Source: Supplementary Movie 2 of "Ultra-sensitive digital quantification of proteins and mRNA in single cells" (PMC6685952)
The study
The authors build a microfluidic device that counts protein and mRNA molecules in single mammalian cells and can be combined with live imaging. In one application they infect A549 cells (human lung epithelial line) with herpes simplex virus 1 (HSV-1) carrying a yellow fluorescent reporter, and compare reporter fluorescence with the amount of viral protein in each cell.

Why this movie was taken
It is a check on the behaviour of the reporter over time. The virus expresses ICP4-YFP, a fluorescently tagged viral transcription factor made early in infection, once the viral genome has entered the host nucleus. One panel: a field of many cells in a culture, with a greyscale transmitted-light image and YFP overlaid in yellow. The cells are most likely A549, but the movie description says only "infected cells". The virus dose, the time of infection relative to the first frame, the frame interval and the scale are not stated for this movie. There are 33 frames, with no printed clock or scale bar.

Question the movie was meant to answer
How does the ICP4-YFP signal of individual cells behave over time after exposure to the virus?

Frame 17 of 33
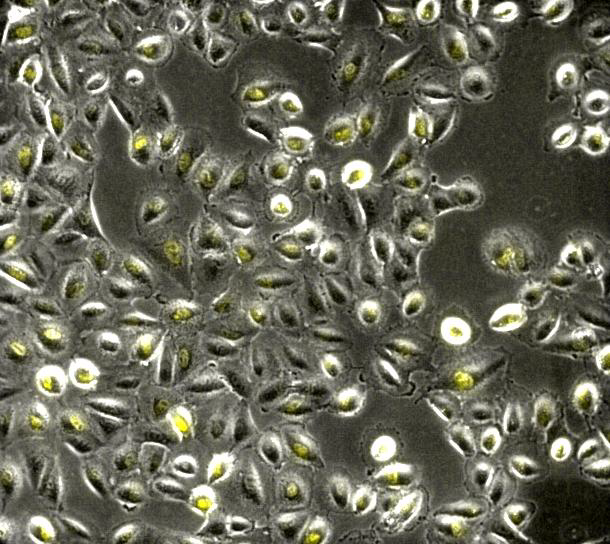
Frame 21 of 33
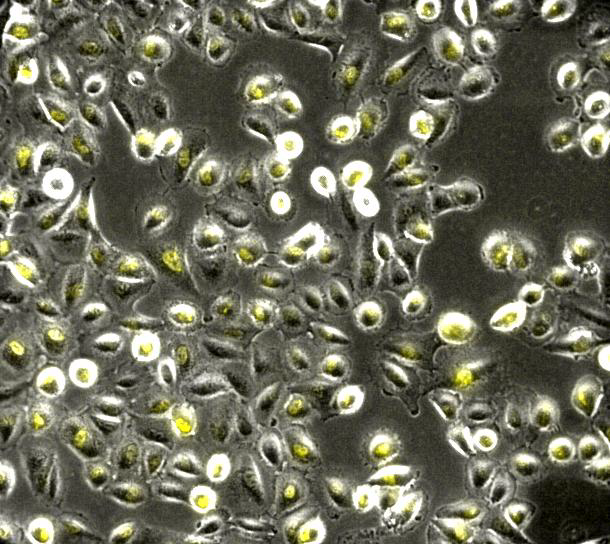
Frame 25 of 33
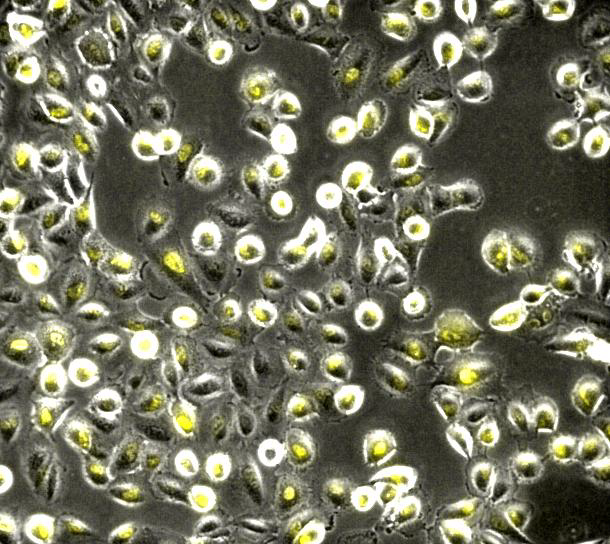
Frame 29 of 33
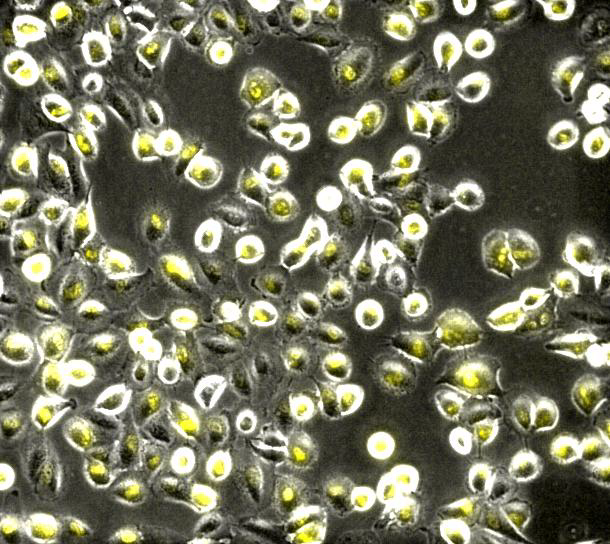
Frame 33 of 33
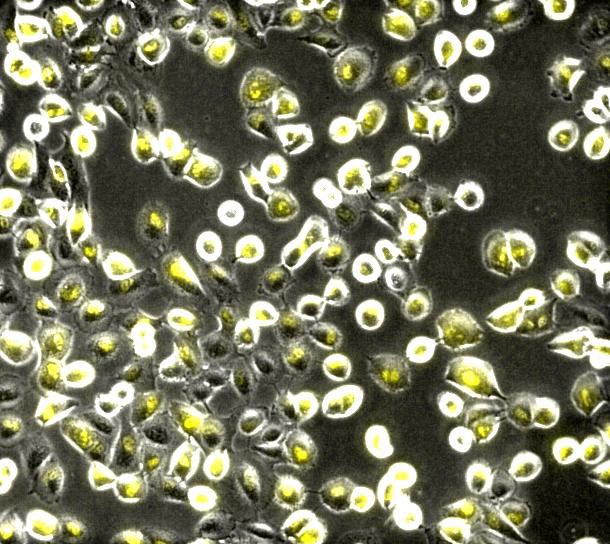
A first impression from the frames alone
Cells with prior ICP4-YFP stay spherical unusually long, become two-lobed and do not respread. Seen: the upper sphere had faint nuclear YFP, rounds at about frames 19-22, stays spherical to frame 29, is two-lobed at frame 30 and still two-lobed and compact at frame 33. The left-sheet pair and the lower-gap sphere behave similarly, the latter with unequal lobes. In contrast, YFP-negative cells round, split and flatten in a few frames (mid-sheet at frames 10-14, lower close-up at frames 8-14). Established: HSV-1 ICP0 can disturb centromeres and mitosis. Inference: an infected cell may enter mitosis, be delayed, and cleave without normal adhesion recovery. Mitotic slippage, failed cytokinesis or blebbing of an arrested cell are alternatives.

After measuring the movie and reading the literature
Virus-positive cells that split do so slowly
In one herpes-infected culture, 6 of 7 dividing cells that already made the viral protein ICP4 took longer from rounding to splitting than any of 7 reporter-negative dividing cells, and several stayed rounded afterwards, but without a chromosome marker or uninfected control the cause is untested.

The decisive tests cannot be run on this material: there is no chromosome marker, no uninfected control, no ICP0 mutant and no second infected movie. What follows is shape and timing in one field.

A normal adherent cell rounds, splits and flattens again. The three cells named by the first reader are real: discs at frames 22-29, 21-27 and 27-31 that turn abruptly two-lobed at 30, 28 and 32. One of them, the lower cell, had already rounded and respread once, which the reader missed. Drift and repeated frames are excluded.

I timed every division I could follow. Reporter-positive cells took 4-11 frames from rounding to splitting, negatives 2-5; 6 of 7 positives were slower than all 7 negatives (p=0.004), and the difference holds against negatives dividing equally late (p=0.022). It weakens without the three cells that prompted the claim (p=0.042), and in the strictest comparison, those four cells against four late negatives, it is not significant (p=0.11). Among positives, reporter level does not predict the delay (rho 0.04). Scoring was by eye and unblinded.

'Do not respread' is too strong. Negatives lost their bright rounded area within two frames in 7/7. Of five positives followed for at least two frames, two stayed compact, two lost about half or more of their bright area slowly, and one flattened at once. The lower cell has one frame of follow-up and says nothing.

The best explanation is that infected cells can enter mitosis, are held there, and then cleave. This is known in kind: ICP0 breaks centromeres, cells stall in early mitosis and divide prematurely without segregation (PMC3447814; its 1999 primary source could not be opened). Drayman and colleagues saw 14% of infected cells divide after viral expression began. ICP0 is inferred, not tested. The main rival is general infection rounding: 5 of 8 long-lived round tracks never split, so rounding may begin before mitosis and inflate the interval, and lost adhesion alone could explain slow flattening. Failed cytokinesis or blebbing remains possible where lobes stay joined.

The source paper uses the movie only to show reporter stability; its HSV figure and supplement contain nothing on division. Left as new is a small timing comparison in live reporter-marked neighbours and a possible slow-respreading effect.

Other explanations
1. General infection rounding superimposed on an ordinary division (about 25% as the whole account). For: 5 of 8 long disc tracks do not cleave; lower itself rounded and respread before its final rounding, so rounding onset can precede mitosis; loss of adhesion would explain slow respreading on its own. Against: abrupt retraction from a spread shape in f and in lower at 25-26.
2. Blebbing or death of an arrested cell, mitotic slippage, or failed cytokinesis (about 10%). For: lobes stay joined to the end in upper, left and lower; uneven outline in lower. Against: two near-equal lobes with separate centres in left, m, i. Mitotic delay followed by failed cytokinesis stays open.
3. Phototoxic or culture-wide delay (about 5%). For: light can prolong mitosis (PMC10620154, abstract only). Against: four late negatives take 3-5 frames and no time trend (rho -0.03).
4. Selection: long-rounded cells were easier to find and positives were scored unblinded. The difference without discovery cells is marginal (p=0.042) and is lost against late negatives only (p=0.11, n=4 v 4).
5. Imaging artefact (<3%): no drift or splice. Halo saturation hides YFP in spheres, so 'faint' YFP there is not a measurement.

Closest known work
Nearest opened: PMC3447814 (passages). It states that cells expressing ICP0 before mitosis stall in early mitosis and then divide prematurely without chromosome segregation. Same: delay then cleavage. Differs: no ICP4-YFP live timing or respreading in the passages read. Left as new: frame-by-frame timing in reporter-positive v negative neighbours, and slow or absent respreading in 4 of 5 cells.
Its primary source, Lomonte and Everett 1999 (PMC112980), could not be opened and may report more, including live morphology.
PMC5676043, Drayman 2017 (passages): 14% of infected cells divided after reporter onset; 70% of dividing cells had lower expression slope afterwards. Same: positive cells divide. Differs: no mitotic duration in passages read.
PMC5750403 (passages): commentary on it. PMC7303953 (passages): review, ICP0 centromere degradation and cell-cycle arrest. PMC10620154 (abstract only): light-prolonged mitosis.

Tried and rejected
YFP inside spheres as a test of open or closed nucleus: saturation masks it. Area of f's YFP as proof of nuclear-envelope opening: no clean rise. Automatic disc tracks as the only census: many do not divide and slow retraction is missed. Reporter level predicting delay: no relation (rho 0.04, p=0.94). 'Positive cells do not respread' as a rule: f flattens, m and r lose about half or more of their bright area. Supplementary Movie 1 as control: unsuitable.

